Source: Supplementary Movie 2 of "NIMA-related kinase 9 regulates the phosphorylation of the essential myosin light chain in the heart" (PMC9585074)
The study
The authors look for kinases that may act on the essential myosin light chain, a sarcomere protein, and test the candidate NEK9 in human cells, human heart tissue and zebrafish embryos.

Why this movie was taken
It compares living zebrafish embryos at 72 hours post fertilization (hpf) carrying different nek9 alleles made with CRISPR/Cas9. The 78del allele (78 bp deletion) is predicted to lack part of the protein kinase domain; the 500del allele (500 bp deletion) gives a premature stop codon. Single-embryo clips appear one after another, labelled by genotype: the first is a wild-type sibling, nek9(+/+), and the last a compound heterozygote, nek9(78del/500del). The legend also lists the heterozygotes nek9(78del/+) and nek9(+/500del); their order is not confirmed. Images are transmitted light, with no fluorescent marker. For cardiac recordings, embryos were anaesthetised with tricaine, mounted in methylcellulose and filmed for about 10 s. No running clock or scale bar is visible; playback speed is not stated.

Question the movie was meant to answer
Do the shape and beating of the heart chambers differ between nek9 genotypes at 72 hpf, and if so, how?

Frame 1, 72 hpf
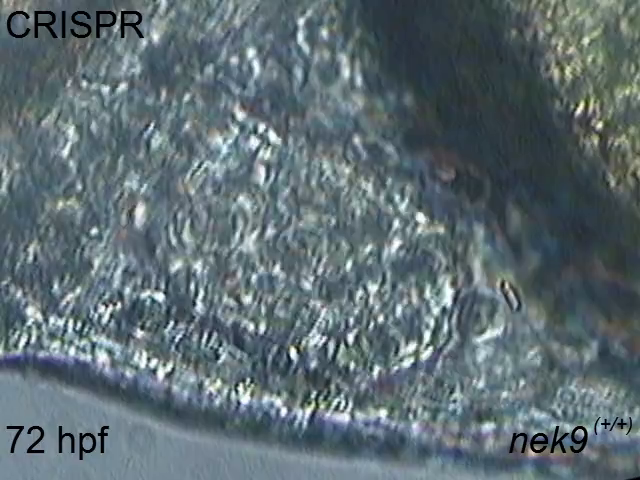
The heart of a 72 hpf zebrafish is a looped, two-chambered pump: blood enters the thin-walled atrium from the sinus venosus, passes through the atrioventricular canal into the thicker ventricle and leaves by the outflow tract. Pacemaker cells at the venous pole start each beat, so the atrium normally contracts before the ventricle. In each cardiomyocyte, calcium lets myosin pull on actin; the essential light chain stiffens myosin's lever arm. In earlier zebrafish work, loss of this chain's C-terminal end, including a putative phosphorylation site, weakened contraction, so a kinase acting there could tune force. The movie asks whether disrupting NEK9, a candidate for that role, changes chamber shape or beating. Embryos this small get enough oxygen by diffusion to survive with a failing heart, so a severe defect can be watched alive.

This wild-type sibling sets the baseline. A broad, rounded, granular structure, probably a blood-filled chamber, most likely the ventricle, lies close to the ventral body wall, with its curved margin best resolved on the side toward the darker tissue, probably near the yolk. No large clear fluid space separates it from the body wall, which argues against marked pericardial oedema. One still cannot give the beat phase, rhythm or force.

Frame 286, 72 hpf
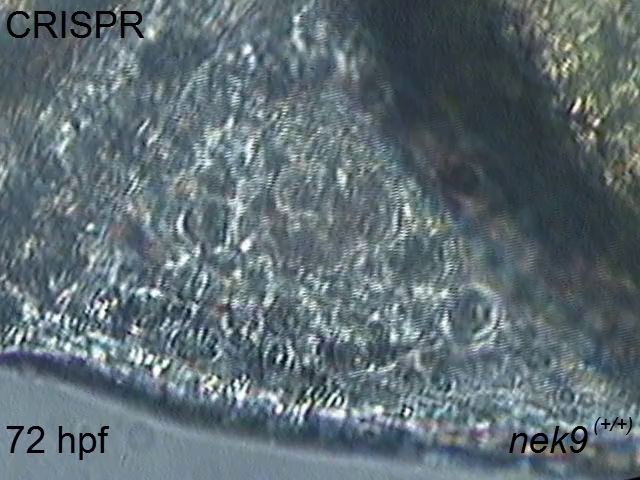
The wild-type heart is beating steadily: the chamber near the ventral body wall fills and empties about ten times in this interval, once every 28 frames or so, with little variation. Each time, its curved margin swells abruptly toward the dark tissue within about 4-8 frames, then draws back gradually over most of the remaining beat. Rapid filling followed by slower emptying fits a ventricle that is charged by a brief atrial contraction and then ejects, so this timing strengthens the ventricular reading. The body wall is only nudged slightly with each beat, so the motion is cardiac rather than embryo drift. The first frame catches the chamber compact, and the current one catches it compact and just about to refill.

A small dark spot with a rust-tinged rim beside the dark tissue is uncovered when the chamber is compact and hidden when it is full. It is possibly a pigment cell or blood in the inflow region; atrial contraction itself is not resolved here. Ejected volume cannot be measured, but the wild-type baseline is clearly a mobile, pumping chamber.

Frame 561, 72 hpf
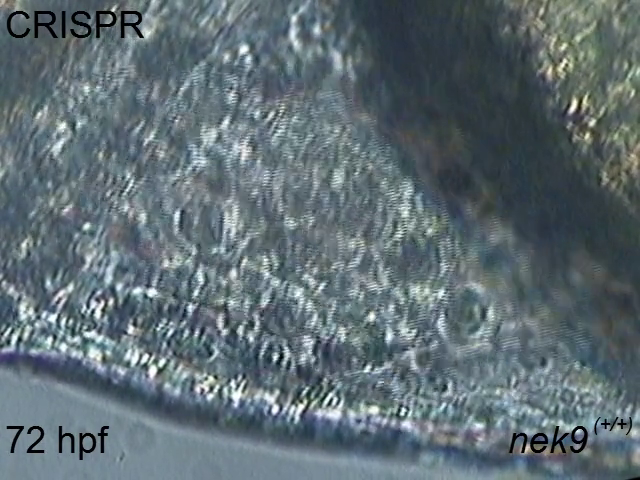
The wild-type heart keeps a steady rhythm through about ten more beats. The probable ventricle passes through compact, full and partly withdrawn states in the same order every time, at 25-29 frames per beat. Such repetition is expected when a pacemaker fires regularly and every impulse spreads through the coupled cardiomyocytes. About 20 beats fit into this clip; if it plays a recording of about ten seconds in real time, the rate is roughly 120 per minute, but the playback speed is not stated.

At its fullest, the chamber presses a smooth, sharply defined convex wall against the dark tissue; at its most compact, the wall pulls well back and the dark spot beside it reappears. Each filling reaches a similar extent, so neither weakening nor a skipped beat is evident. The current frame again catches the wall withdrawn and blurred, just before the abrupt refilling seen in other beats. Rounded profiles that stay in place while the chamber moves behind them are probably overlying cells rather than moving myocardium.

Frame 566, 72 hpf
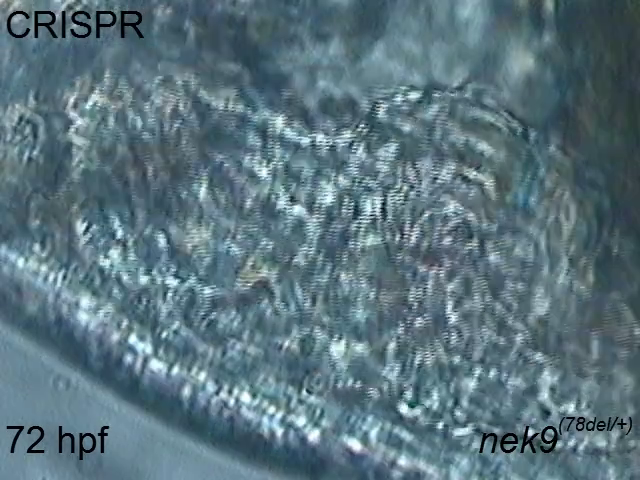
The movie now moves to a second embryo, a nek9(78del/+) heterozygote, so the different appearance is not a change in the wild-type heart. This animal tests whether one normal nek9 copy is enough. A 78 bp deletion would remove 26 amino acids and keep the reading frame if splicing is unaffected, so a shortened protein might be made. Because NEK9 is known to self-associate, that protein could in principle interfere with its normal partner; otherwise the normal allele probably supplies enough kinase.

The heart occupies a broad area inside the body wall. A rounded, smoothly arched chamber margin meets the neighbouring tissue, with a shallow indentation separating it from a second region, possibly the boundary between two chambers. No large, clear pericardial space is evident, arguing against gross oedema. Nested arcs along the margin may be layers of the wall and nearby tissue. Different orientation prevents size comparison with the wild type, and one moment cannot show its beat.

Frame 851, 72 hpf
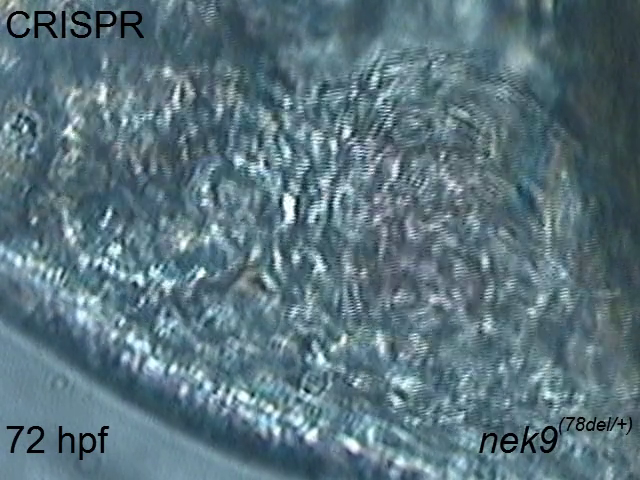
The nek9(78del/+) heart is beating, and its two chambers fill in turn about nine times in this interval, one beat every 31 frames, slightly slower than the wild-type embryo. The arched chamber beside the dark tissue takes up blood gradually, then loses its tint within 4-8 frames as the region across the indentation suddenly tints and bulges. That second region then empties while the arched chamber begins to refill. Blood therefore passes from the arched chamber into its neighbour, and blood tint at the yolk edge suggests that the arched chamber is supplied from that side. This identifies it as probably the atrium, the neighbour as probably the ventricle, and the indentation as the atrioventricular junction. The current frame catches the atrium full, just before it contracts, while the body wall barely moves.

One normal nek9 copy therefore appears sufficient for coordinated pumping in this embryo, and no oedema has appeared. A mild loss of force could still be missed, and one embryo cannot show that the slower rate comes from the allele. Fine stripes inside the moving chambers are probably video artefacts, not myofibrils.

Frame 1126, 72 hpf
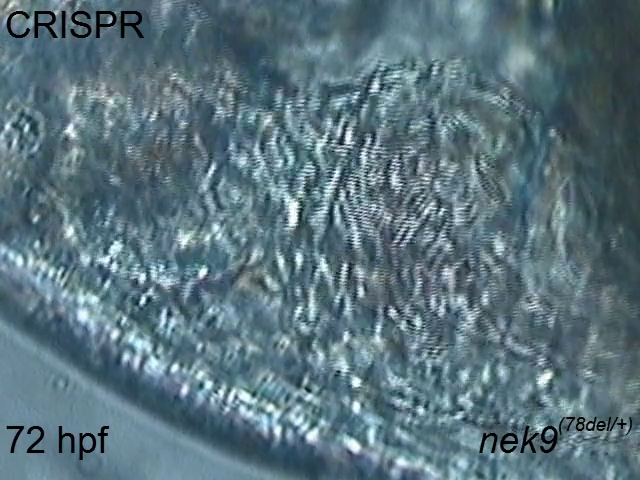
The nek9(78del/+) heart keeps moving blood between its two chambers for about nine further beats, with no sign of failing. At one extreme the arched chamber, probably the atrium, is domed and blood-tinged while its neighbour is pale. Within 4-8 frames it flattens and loses almost all its tint as the probable ventricle becomes broad and strongly tinged. Such near-complete clearing suggests the atrial cardiomyocytes shorten enough to expel much of their blood, although overlying tissue prevents measuring an ejection fraction.

The notch between the chambers is deepest while the ventricle empties and the atrium begins to refill. This refines my earlier note: the notch is sharpest partway through the exchange, and the swollen ventricle largely smooths it out just after the atrium has emptied. The current frame catches the atrium at the end of filling, about one beat after its last emptying, so contraction should follow almost at once.

Full and emptied states recur at similar sizes, and beats last 28-32 frames, so neither dilation, weakening nor a dropped beat is evident. The clip holds about 18 beats, against about 20 in the equally long wild-type clip.

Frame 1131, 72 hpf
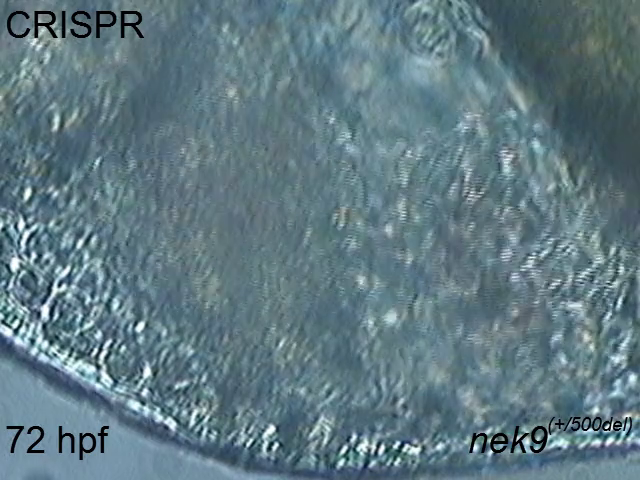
The movie now moves to a third embryo, a nek9(+/500del) heterozygote, so the changed appearance is a new animal rather than a change in the previous heart. This allele asks a cleaner dosage question. Transcripts with a premature stop codon are often destroyed by nonsense-mediated decay, and any truncated protein may not work, so this heart probably depends on kinase from its single normal copy. Compensation by the normal allele or by maternal product could hide a deficit.

Coarsely granular tissue with a faint reddish tint lies beside the dark, probable yolk tissue and may be a blood-holding chamber. A smoother region next to it could be the other chamber or tissue out of focus, and no chamber boundary is sharp enough to choose. Tissue reaches the ventral body wall without an obvious clear fluid space, which argues against gross pericardial oedema. Beating and filling cannot be judged from this single moment.

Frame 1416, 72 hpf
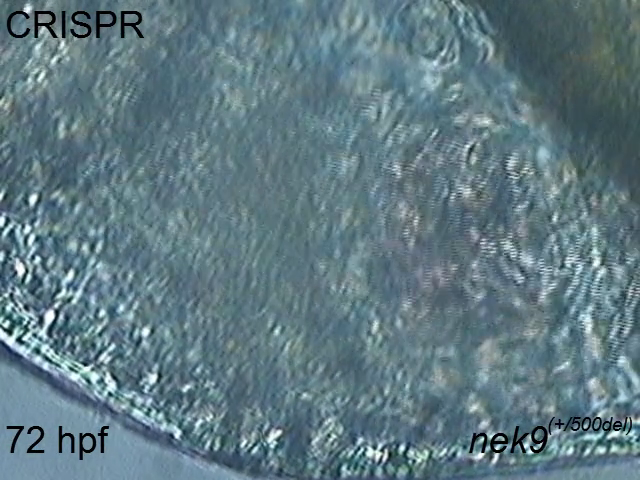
The nek9(+/500del) heart is beating, and blood shifts between two chambers about eight times in this interval, one beat every 34 frames. Tint appears first at the yolk end of the granular chamber, spreads through it, and reaches the smoother neighbouring region about half a beat later, when the granular chamber abruptly clears. A thin boundary briefly sharpens between them. This order follows the path of blood through the heart, so the granular chamber is probably the atrium and the smoother region, left uncertain earlier, the ventricle lying slightly out of focus. The current frame again catches the atrium blood-filled. Its coarse grains rearrange between moments and are probably blood cells and moving wall; the comb-like stripes across them come from video recording of fast motion, not myofibrils.

The alternation fits coordinated atrioventricular conduction, so one normal nek9 copy, perhaps helped by maternal product, appears enough to sustain pumping here. No gross oedema is evident. The beat is about a fifth longer than in the wild-type embryo, but individual variation, temperature or anaesthetic could explain that. Any mild loss of force remains unresolved.

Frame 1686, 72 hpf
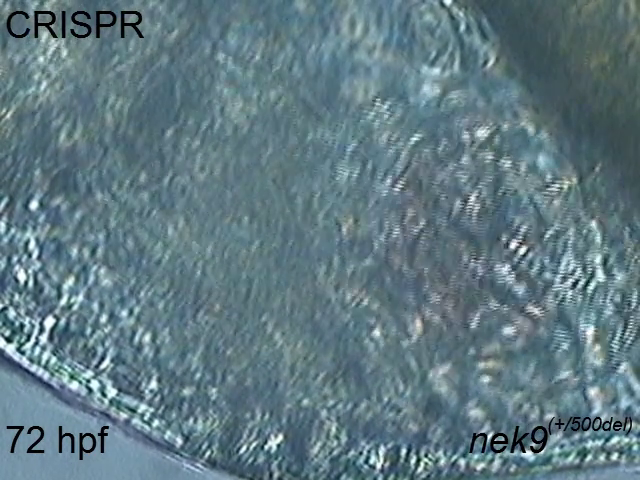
The nek9(+/500del) heart keeps a regular rhythm through eight more beats, and its two chambers go on filling alternately. The granular chamber, probably the atrium and blood-filled at the outset, clears abruptly as its smoother neighbour, probably the ventricle, takes up the tint; the atrium then refills more gradually, and the same exchange repeats. Beats last 32-36 frames and fillings look similar, so pacemaker firing and conduction between the chambers appear dependable, with no dropped beat or progressive dilation.

When the atrium empties, its wall draws away from the filled ventricle. This refines the earlier single boundary: two fine edges appear with a pale strip between them, probably the facing chamber walls separated by a little pericardial fluid or junctional tissue. The strip narrows or disappears on refilling, so it looks like normal wall movement rather than oedema. The current frame catches the atrium full again, near the end of filling. One normal copy still appears sufficient for pumping here, though modest force loss could go unseen.

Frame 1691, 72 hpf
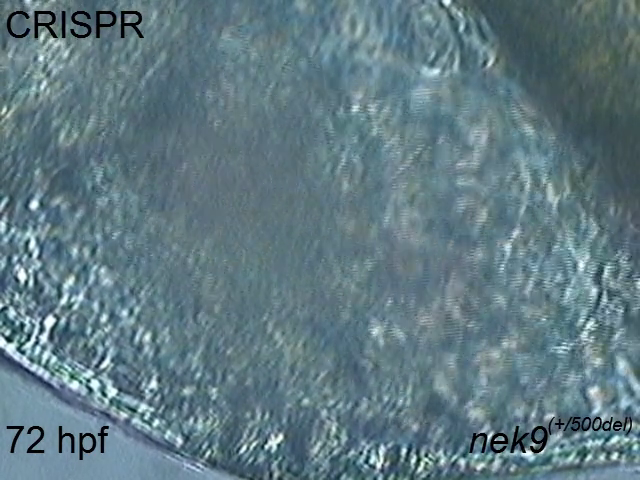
The nek9(+/500del) heart is caught at the start of atrial emptying. The granular chamber, probably the atrium, was full and strongly tinged a few frames ago and has already lost much of its tint and coarse grain, while its smoother neighbour has gained a faint, diffuse blood tone. The change took about a seventh of a beat and follows directly on the full state, so blood is now passing into the probable ventricle rather than returning. This is the fast part of the cycle, when atrial cardiomyocytes shorten together and the relaxed ventricle receives their blood.

Fine, slightly wavy edges now show on the yolk side of the granular chamber, probably its wall drawn inward or folded as it shortens, although motion blurs them. This suggests the wall moves on more than the side facing its neighbour, the only movement noted earlier. The body wall and the rounded cells beside the yolk stay nearly in place, so the heart itself is moving. No weakening or oedema has appeared, but force remains unmeasured.

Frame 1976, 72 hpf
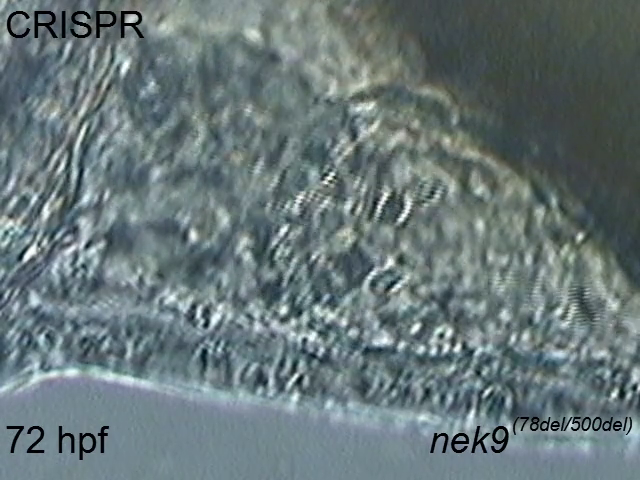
The movie moves to its last embryo, the nek9(78del/500del) compound heterozygote, and its heart beats about eight times in this interval. This is the key test, because neither nek9 copy is normal: any NEK9 activity would have to come from a shortened 78del protein or leftover maternal product. Two regions alternate. The region beside the probable yolk, probably the atrium, enlarges slowly and pushes a slanting boundary outward. It then narrows abruptly and its yolk-side margin drops, while the larger headward region, probably the ventricle, swells into a rounded dome toward the yolk and afterwards withdraws.

Pacemaking, contraction and alternate filling therefore persist. The rhythm is less even than in the earlier embryos: most beats last 28-36 frames, but two last about 40 or more. The heterozygotes' strong exchange of blood tint is absent. It was also weak in the wild type, so tint alone proves little. Here, however, a few separate oval bodies, probably single blood cells, drift and linger in the probable atrium, suggesting that few cells pass through. Different views prevent ranking force. The embryo drifts slowly, and no clear oedema space is visible.

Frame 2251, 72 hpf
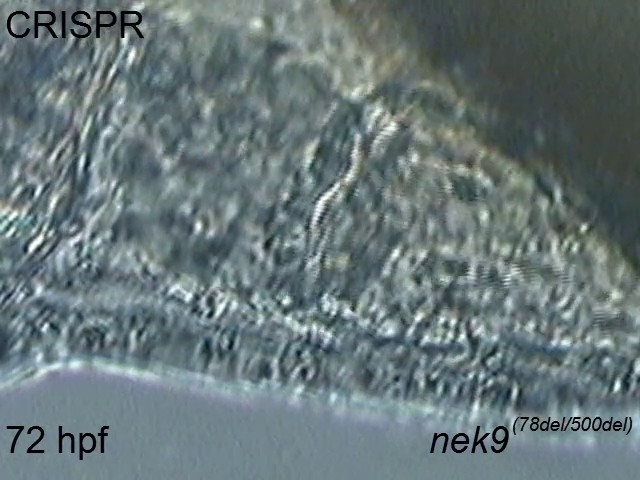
The nek9(78del/500del) heart goes on contracting and relaxing through about nine beats, with no sign of stopping. The rhythm is now faster and somewhat steadier, about 30 frames per beat, and no long pause recurs. In each beat the probable atrium beside the yolk empties abruptly and the headward chamber, probably the ventricle, domes toward it, bounded briefly by a second, dark curved edge on the yolk side. As the dome withdraws, the slanting boundary sharpens into a thin, wavy line, as in the current frame, then creeps outward while the atrium refills. The line is probably facing chamber walls seen edge-on, with its waviness suggesting slack or folding.

Fast motion at the start of each contraction smears a broad area, including the inner body wall nearest the yolk, which is probably tugged slightly by the beat.

A few separate oval bodies, probably blood cells, still move within the probable atrium instead of a dense stream. Alternate filling is therefore visible, but the amount of blood ejected is not; poor circulation or few red cells could explain the sparse cells. No gross oedema is evident.

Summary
The zebrafish heart moves blood by alternating contraction. Pacemaker impulses spread through coupled cardiomyocytes, and myosin shortens each chamber while its neighbour relaxes and fills. All clips are from 72 hpf, so the movie compares genotypes rather than stages.

In the first clip, the wild-type chamber, probably the ventricle, filled abruptly to a smooth convex margin and drew back gradually, about 20 times. In the nek9(78del/+) and nek9(+/500del) clips, blood tint filled the yolk-side chamber, probably the atrium, then passed abruptly into its neighbour, probably the ventricle, about 18 and 17 times.

In the last clip, the nek9(78del/500del) heart also alternated, about 17 times: the yolk-side chamber emptied abruptly as the headward chamber domed toward it. The boundary between them became thin and wavy after the dome withdrew. Only a few separate blood-cell-like bodies were visible in the probable atrium. No gross pericardial oedema was evident in any embryo.

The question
The movie answers this partly. Both heterozygotes pumped in a coordinated way, so one normal copy appears enough in these embryos. Each beat lasted about 28 frames in wild type, 31 in nek9(78del/+), 34 in nek9(+/500del) and 33 in the compound heterozygote. If each clip plays about ten seconds in real time, these are roughly 120, 110, 100 and 100 beats per minute. With one embryo per genotype, such differences may be individual.

The compound heterozygote differs mainly in rhythm and contents. Its beats ranged from about 28 to 44 frames, with two long ones early, while each other embryo stayed within about 4 frames. Its probable atrium held sparse cells. Beating and alternate filling are not lost, and a weak stroke is not shown.

Orientation, focus and colour balance differ, so chamber size, force and ejection cannot be ranked. The study's companion knockdown movie shows a large fluid-filled pericardium at the same age; nothing that severe is visible here.

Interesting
1. The compound heterozygote's probable atrium shows single drifting cells instead of dense, tinted blood. Tint was weak in the wild type too, so the sparse cells are the better clue. Circulation may be poor, or red cells few, since NEK9 acts in mitotic spindle assembly (PMC4632185). Confidence is moderate for the sparse cells, low for the cause. Haemoglobin staining and tracking labelled red cells at high frame rate would separate these.

2. Its rhythm was uneven early and faster later. This could reflect unstable pacemaking, recovery from handling or anaesthetic, or uneven frame capture in the recording. Confidence is moderate for the variable intervals in this clip and low for a genotype effect. Longer recordings of many genotyped siblings, with calcium imaging, would test it.

3. Contraction and alternate filling persist with neither nek9 copy normal. Moderate to high confidence applies to the persistence, low to its cause. Maternal product or a partly active 78del protein may remain, or NEK9 may tune force without being needed for pacemaking. Protein blots, maternal-zygotic 500del mutants and calcium imaging paired with wall motion would test this, with wild-type or kinase-dead nek9 rescue.

